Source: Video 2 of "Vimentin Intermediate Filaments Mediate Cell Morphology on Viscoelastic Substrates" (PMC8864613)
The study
The authors culture wild-type and vimentin-null mouse embryonic fibroblasts on polyacrylamide hydrogels that are either purely elastic or viscoelastic, and test what the intermediate filament protein vimentin does in how cells respond to the substrate.

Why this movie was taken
It is one of a pair of time-lapse movies, one wild-type and one vimentin-null, of cells on the viscoelastic gel. By file order this one should be the vimentin-null cell; no label in the frames confirms the genotype, so it is not certain. The gel contains trapped linear polyacrylamide chains (storage modulus about 5 kPa, loss modulus about 500 Pa); collagen I is attached by NHS to the elastic network only. Single panel, apparently bright field (10× objective, 37 °C, 5% CO2), grey scale, no fluorescent marker. 61 frames; frame interval and total duration are not stated. Scale bar 50 µm.

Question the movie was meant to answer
How do the shape, edge and position of a cell on this gel behave over time?

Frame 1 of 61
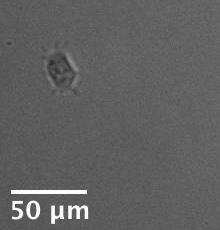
A single mouse embryonic fibroblast, probably vimentin-null, sits isolated on a soft viscoelastic gel, gripping it through collagen I. In fibroblasts generally, integrins bind the collagen and link it through adhesion proteins to actin. Actin polymerization pushes the edge outward, while myosin II pulls on the adhesions and tests the resistance of the gel. Here collagen is tied only to the elastic network, but the trapped linear chains dissipate part of each pull, so resistance depends on how fast the cell loads its adhesions. Vimentin filaments normally form a stretchable cage around the nucleus, interact with actin and microtubules, and help stabilize cell shape and polarity. The movie asks whether the cell can spread, hold an edge and move on this gel, presumably without that network.

At the start the cell is barely spread: its compact, slightly angular body measures only about 20 by 25 µm, far smaller than a well-spread fibroblast on stiff substrate. It is not inert, because short, faint projections extend from both ends, probably small protrusions or retraction fibres anchored to collagen. No broad lamellipodium or clear front and rear is visible, so the cell appears unpolarized. One frame cannot tell whether it is beginning to spread, has retracted, or stays this way.

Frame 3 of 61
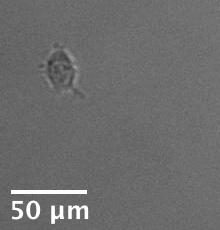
The cell is probing the gel around its perimeter with short-lived protrusions rather than spreading. A projection that stood out beyond the upper end shortens to a small knob, another near the lower end is lost, and a new one appears on the flank. At the opposite lower corner, where a faint projection stood in the first frame and then disappeared, the cell sends one out again, now the longest at about 8 µm. This turnover while the body stays in place makes retraction fibres a less likely explanation for most of them than I suggested at the start.

Actin polymerization probably drives these extensions, and those whose adhesions fail to hold are pulled back by actin flow and myosin. On similar gels with collagen only on the elastic network, 3T3 fibroblasts spread less than on elastic gels and fail to build large focal adhesions [PMC7334032], so young adhesions may not mature here either, though the movie does not show adhesions or force. The rounder knobs could instead be small blebs, pushed out by pressure.

The body only tapers slightly, with no lamellipodium or net movement, so the longest protrusion has not yet set a front.

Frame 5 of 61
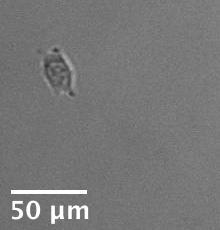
The fibroblast keeps extending and withdrawing protrusions without holding any of them. It first withdraws the long projection at its lower corner and sends out two thin, straight ones, several micrometres long, from its upper end and shoulder. One frame later the shoulder projection is almost gone, the upper one has been replaced by a compact knob near its base, and a short knob is back at the lower corner. Their slender shape suggests actin-bundle, filopodium-like extensions rather than blebs. The knobs may be retracting protrusions, although small blebs remain possible.

Probably the young adhesions slip or disassemble before they can bear myosin's pull. Missing vimentin or gel dissipation could contribute, but this cell alone cannot separate them.

The body becomes slightly narrower, with knobs now at opposite ends, and the lower corner has been reused. This hints at a bipolar axis. The shift of about 2–3 µm is too small to call migration and could include stage drift.

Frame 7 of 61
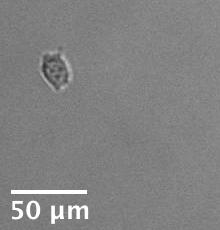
The fibroblast gives up the end-to-end arrangement I read as a possible bipolar axis, so that hint was premature. The knobs at its upper end and lower corner are both gone one frame later; two small projections then stand at the upper corners and a thin one on the flank. By now the flank projection is lost too, and only a faint knob remains just beyond one upper corner. With its projections, the cell shortens from about 31 to 27 µm, while the body itself stays close to 25 µm long.

The cell is therefore losing protrusions faster than it stabilizes them. Probably actin flow and myosin pull them in before their adhesions mature, although actin assembly that simply stops would look similar. The lower end now narrows to a blunt point away from the lost knob, which suggests that cortical tension is reshaping the body as anchorage changes. The body moves only 1–2 µm, so the cell is still probing in place.

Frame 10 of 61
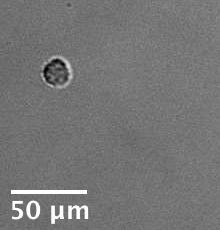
The fibroblast gives up its remaining extensions and rounds up, a shift from probing around an angular body to almost no spreading. The pointed lower end pulls in first, within one frame, while a curved projection about 6 µm long stands at the upper end. Its bend suggests it is slack rather than pulled taut between the cell and a firm collagen anchor. One frame later only a pointed base remains, and now the outline is smooth and nearly circular, about 18 µm across instead of 24 µm long.

Probably too few adhesions remain to resist the contractile actomyosin cortex, so cortical tension draws the cell toward a sphere. Its darker interior fits a thicker, more upright body, though focus could contribute. Weak anchorage on the dissipative gel could explain this, as could rounding for mitosis or early death, but no division or vigorous blebbing is visible. The centre moves only about 1 µm, so the cell seems to remain attached.

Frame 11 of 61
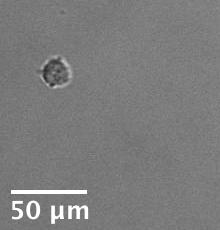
The fibroblast starts probing again straight after rounding up, so the near-spherical state was a brief lapse in protrusion. Within one frame it extends a thin projection about 3 µm long from one flank and small knobs from its upper end and lower corner, and its smooth outline becomes slightly angular. Actin assembly has probably restarted at several cortical sites. The slender flank projection looks filopodium-like, while the compact knobs could be short actin protrusions or small blebs.

The return of protrusions without division makes mitotic rounding less likely, and it also weakens early death, although the unknown frame interval and possible blebs leave some doubt. The body stays about 18–19 µm across and its centre moves only about 1 µm, so these contacts have not yet produced spreading or traction toward one side. The interior looks paler, but the empty gel loses contrast in the same frame, so this is mostly imaging and no evidence of flattening. With projections on three sides, the cell still has no front.

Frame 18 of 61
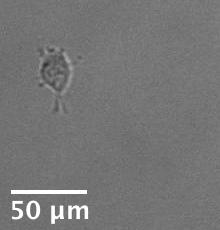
The fibroblast now begins to spread and keeps an anchored extension at one end, its first real gain over the protrusion turnover seen so far. It sends out projections on several sides, elongates, and by frame 15 is a paler, angular cell about 25 µm wide. Its nearly straight or inward-curving edges run between projecting corners, the shape expected when cortical tension is resisted by discrete adhesions. Corner shape and paler body together support real flattening, and early death now looks unlikely.

The lower projection begins as a short knob at one corner in frame 13, lengthens in the next two frames and then shifts several micrometres along the lower end as it becomes a forked process about 12 µm long. From frame 16 its end stays roughly in place, so its adhesions have probably matured enough to bear myosin's pull. The flank and upper projections still come and go, and the body narrows to about 20 by 30 µm as side anchorage is lost. This restores an end-to-end axis, but the centre moves only 1–2 µm: the cell has elongated without migrating.

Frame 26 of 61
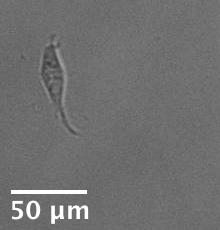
The fibroblast becomes a slender spindle by extending both poles, and it loses its first long extension along the way. The lower fork first lengthens to over 20 µm while the upper end gives up its projections and rounds off. The fork then shrinks to about 10 µm within one frame, leaving a dark, thick band at its base, probably cytoplasm and membrane bunched up as the prongs recoil. So I overstated the fork's anchorage: its adhesions did not hold lastingly.

The upper end now grows out as well: by frame 25 its tips stand about 12 µm beyond the edge it had rounded to, and it flares between two corner projections before narrowing again. The lower pole sends out a single process that reaches about 24 µm, while the body narrows to about 16 µm and the flank projection is lost. The body stays within about 3 µm of its place, so both are outgrowth rather than tails left by a departing cell. The lower process curves, which suggests low tension. Actin probably drives the tips, with microtubules perhaps supporting the shaft.

Reuse of the lower pole suggests a lasting polarity cue, but with both ends growing the cell has elongated without choosing a direction to migrate.

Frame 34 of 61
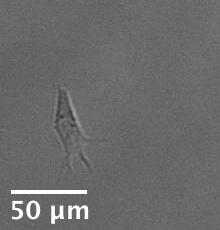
The fibroblast now migrates: it turns the pole it kept reusing into a front and hauls its body about 30 µm toward it. The upper end first loses its projections and pulls in by nearly 20 µm, while the opposite tip stays roughly in place, broadens and then branches. This timing argues for traction rather than stage drift. The process was probably anchored well enough for myosin to pull the body forward once the rear adhesions released, so its curve did not mean that it could not bear load.

The rear then nearly pauses while the prongs advance, and later closes in on the front again, an inchworm-like alternation. The front spreads into a paler, flatter region with four projections. By the last frame one side projection has gone, the other has thinned to a fine strand about 17 µm long, and two lower prongs remain. Probably actin extends several competing branches and adhesion selects among them. Polarity has lasted, but still without a broad lamellipodium.

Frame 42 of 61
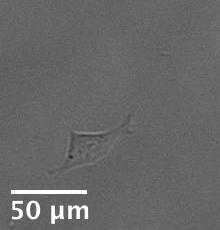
The fibroblast turns by letting a side branch take over as its leading end, so lasting polarity, as I described it last time, was overstated. The fine side strand first collapses to a short knob, but the same site soon regrows as a flatter region with several prongs, while one lower prong shortens and disappears. Actin assembly has probably shifted to the flank, with signals kept there even after a failed extension.

The old rear thins to a taut point, then recoils about 15 µm in one frame and about 8 µm more soon after. This fits sudden adhesion release under myosin tension; the side and remaining lower prongs hold, which argues against drift. The body shifts about 20 µm and now spans two opposed poles about 65 µm apart, one ending in a forked process. The edge joining the former rear to that process runs nearly straight, as expected where cortical tension pulls between two held points. A thick actin bundle there is less likely, because 3T3 fibroblasts make no stress fibres on similar gels with collagen only on the network [PMC7334032]. The new axis lies roughly at a right angle to the old one, still with no broad lamellipodium.

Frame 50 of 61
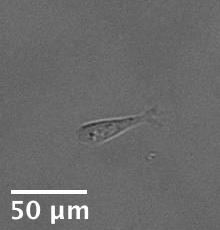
The fibroblast settles a tug-of-war between opposed poles: the newer forked process keeps its hold, and the older pole lets go. The older pole first pushes its tip out by about 12 µm, then the tip creeps only a little farther while the process is drawn into a narrow strand about 30 µm long, so it was probably under load. The former rear also regrows a thin projection, briefly restoring a third pole. The strand then vanishes within a single frame, leaving a blunt corner about 40 µm from its former tip, the largest sudden retraction so far. This suggests that adhesions gave way under myosin tension; no visible fragment stays on the gel, which argues against the strand snapping.

The forked process shrinks to a knob, then regrows and advances about 20 µm overall before slipping back slightly. The body shifts about 17 µm in all: roughly half of it sideways while both poles hold, then the rest mainly toward the fork once the strand is gone. Cortical tension probably rounds the freed end, making a teardrop. The forked end is probably the front, though a pale margin at the blunt end leaves room for a reversal. The particle near the fork drifted in from outside, so the cell did not shed it.

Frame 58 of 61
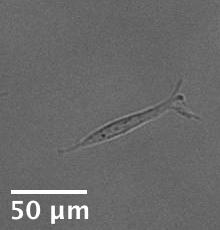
The fibroblast stretches into a spindle because both poles extend at once, so I was wrong to call the contest between poles settled. The blunt end soon sends out a thin projection that hooks, shortens and splits before becoming a single tail. Its tip reaches about 15 µm beyond the former cell edge and then stays roughly in place. It is therefore new outgrowth, not a fibre left behind by a retreating body, and it probably now anchors the rear.

The forked pole remains the stronger front, with its branch point advancing about 20 µm. Its prongs still turn over: the lower one nearly disappears, then regrows to about 20 µm, while a middle one seems to collapse into a rounded knob, probably recoiled cytoplasm.

The body moves only about 8 µm forward but narrows from about 14 to 11 µm as total length rises from roughly 55 to 95 µm. Probably myosin tension between two anchored ends, with microtubules supporting the shaft, shapes this spindle. Actin still builds competing prongs rather than a broad lamellipodium.

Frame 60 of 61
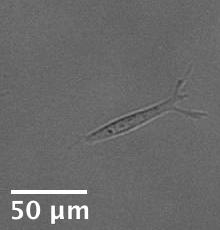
The fibroblast releases its rear and lets its body follow the forked front, so the tail I described as probably anchored held only briefly. The tail is drawn in by about 16 µm within one frame, faster than most of the outgrowth seen so far, while both main prongs hold. This again fits adhesions giving way under myosin tension. The body then moves about 5 µm forward in total, judged by a dark granule inside it, while the fork's branch point barely shifts. A faint strand about 12 µm long next appears behind the cell; it could be renewed outgrowth or a thin fibre too faint to see a frame earlier.

At the front, the rounded knob is resorbed and a short prong grows at nearly the same site. The upper prong reaches about 12 µm farther, but its outer part is now a thin filament beyond a thicker stub, so cytoplasm may be withdrawing from it. Direction persists while individual prongs turn over, still without a broad lamellipodium.

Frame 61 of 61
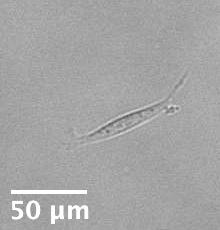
The fibroblast weakens its front and rebuilds its rear in one frame, so the persistent direction I described last time was overstated. The lower front prong pulls in by about 17 µm and bunches into a lumpy knob, while the middle prong disappears. This fits adhesions failing under myosin tension, with membrane and cytoplasm piling up during recoil. The upper prong remains, thicker along most of its length, so cytoplasm has probably flowed into it rather than withdrawn, as I had suggested.

At the rear, the cell extends a paler, tapered region with faint short projections where only a thin strand stood. This favours renewed actin-driven outgrowth over a leftover fibre, although brighter, possibly refocused imaging may exaggerate its extent. The body slips back only about 2 µm, so reversal is possible but unproven. The movie ends with an elongated, motile cell still competing between poles, without a lasting broad lamellipodium; missing vimentin could contribute, but this cell alone cannot show it.

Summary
A fibroblast moves by pushing out actin-based protrusions, gripping collagen through integrins and pulling with myosin II; whichever adhesions hold decide its shape and direction. This single cell, probably vimentin-null, first failed to hold any grip: in frames 1–7 it extended and withdrew short projections around a body of about 20 by 25 µm, and by frame 10 it had rounded to about 18 µm. It resumed probing at frame 11, flattened by frame 15 and became a spindle by frame 26 by extending both ends, the lower one after losing its first long fork. Between frames 26 and 34 the body travelled about 30 µm toward the lower pole. By frame 42 a side branch had turned the axis by roughly a right angle, and at frame 49 the older pole let go, leaving a teardrop by frame 50. It then stretched to about 95 µm by frame 58, released its rear at frame 59 and rebuilt it by frame 61. Molecular roles are inferred, since nothing was labelled.

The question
On this gel the cell went from compact or round (frames 1–11) to long and narrow (frames 26–38 and 50–61), with a triangular phase between while it turned. Its edge stayed unstable: narrow, often forked prongs grew, failed and regrew, and no broad lamellipodium lasted. Its body stayed within several micrometres until frame 26, then moved in steps and turned, ending about 55 µm from its start. The movie answers the descriptive question clearly for one cell; frames 10, 18, 26, 34, 42, 49 and 61 show the main changes. The unknown frame interval prevents speeds. In the companion movie, probably wild-type, the main cell opened broad, fan-like fronts that this cell never showed. Yet it too released its long tail within one frame, leaving a fragment on the gel, and had rounded by the end, while a second cell stayed round. Rounding and sudden release are therefore not peculiar to this cell, and may owe more to the gel: 3T3 fibroblasts on similar gels with collagen only on the network spread less, pull less and move faster than on elastic gels [PMC7334032]. Vimentin's role needs elastic-gel controls and many cells of both genotypes.

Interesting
1. The cell regrew protrusions where earlier ones had collapsed: the lower pole (frames 18–26) and the flank (frames 34–42). Residual adhesions, local Rac/Cdc42 activity or microtubules could mark these sites. I am moderately sure of the reuse, unsure of the cause. Test: image paxillin and a Rac biosensor, and compare regrowth sites with chance.

2. The cell rounded at frame 10 and resumed protruding one frame later, then spread. Spreading may need enough adhesions to outlast cortical tension, with a relapse when too few hold. I am confident of the sequence, unsure of the threshold. Test: mild myosin inhibition or graded collagen density, with many cells scored.

3. Failing prongs bunched into dark or lumpy knobs (frames 22, 58 and 61), while trailing or losing poles recoiled within single frames (frames 39, 49 and 59). Sudden adhesion failure under tension could explain both; blebbing could mimic the knobs. I am moderately sure. Test: traction microscopy with membrane and actin markers, and laser cutting of a prong, in both genotypes.

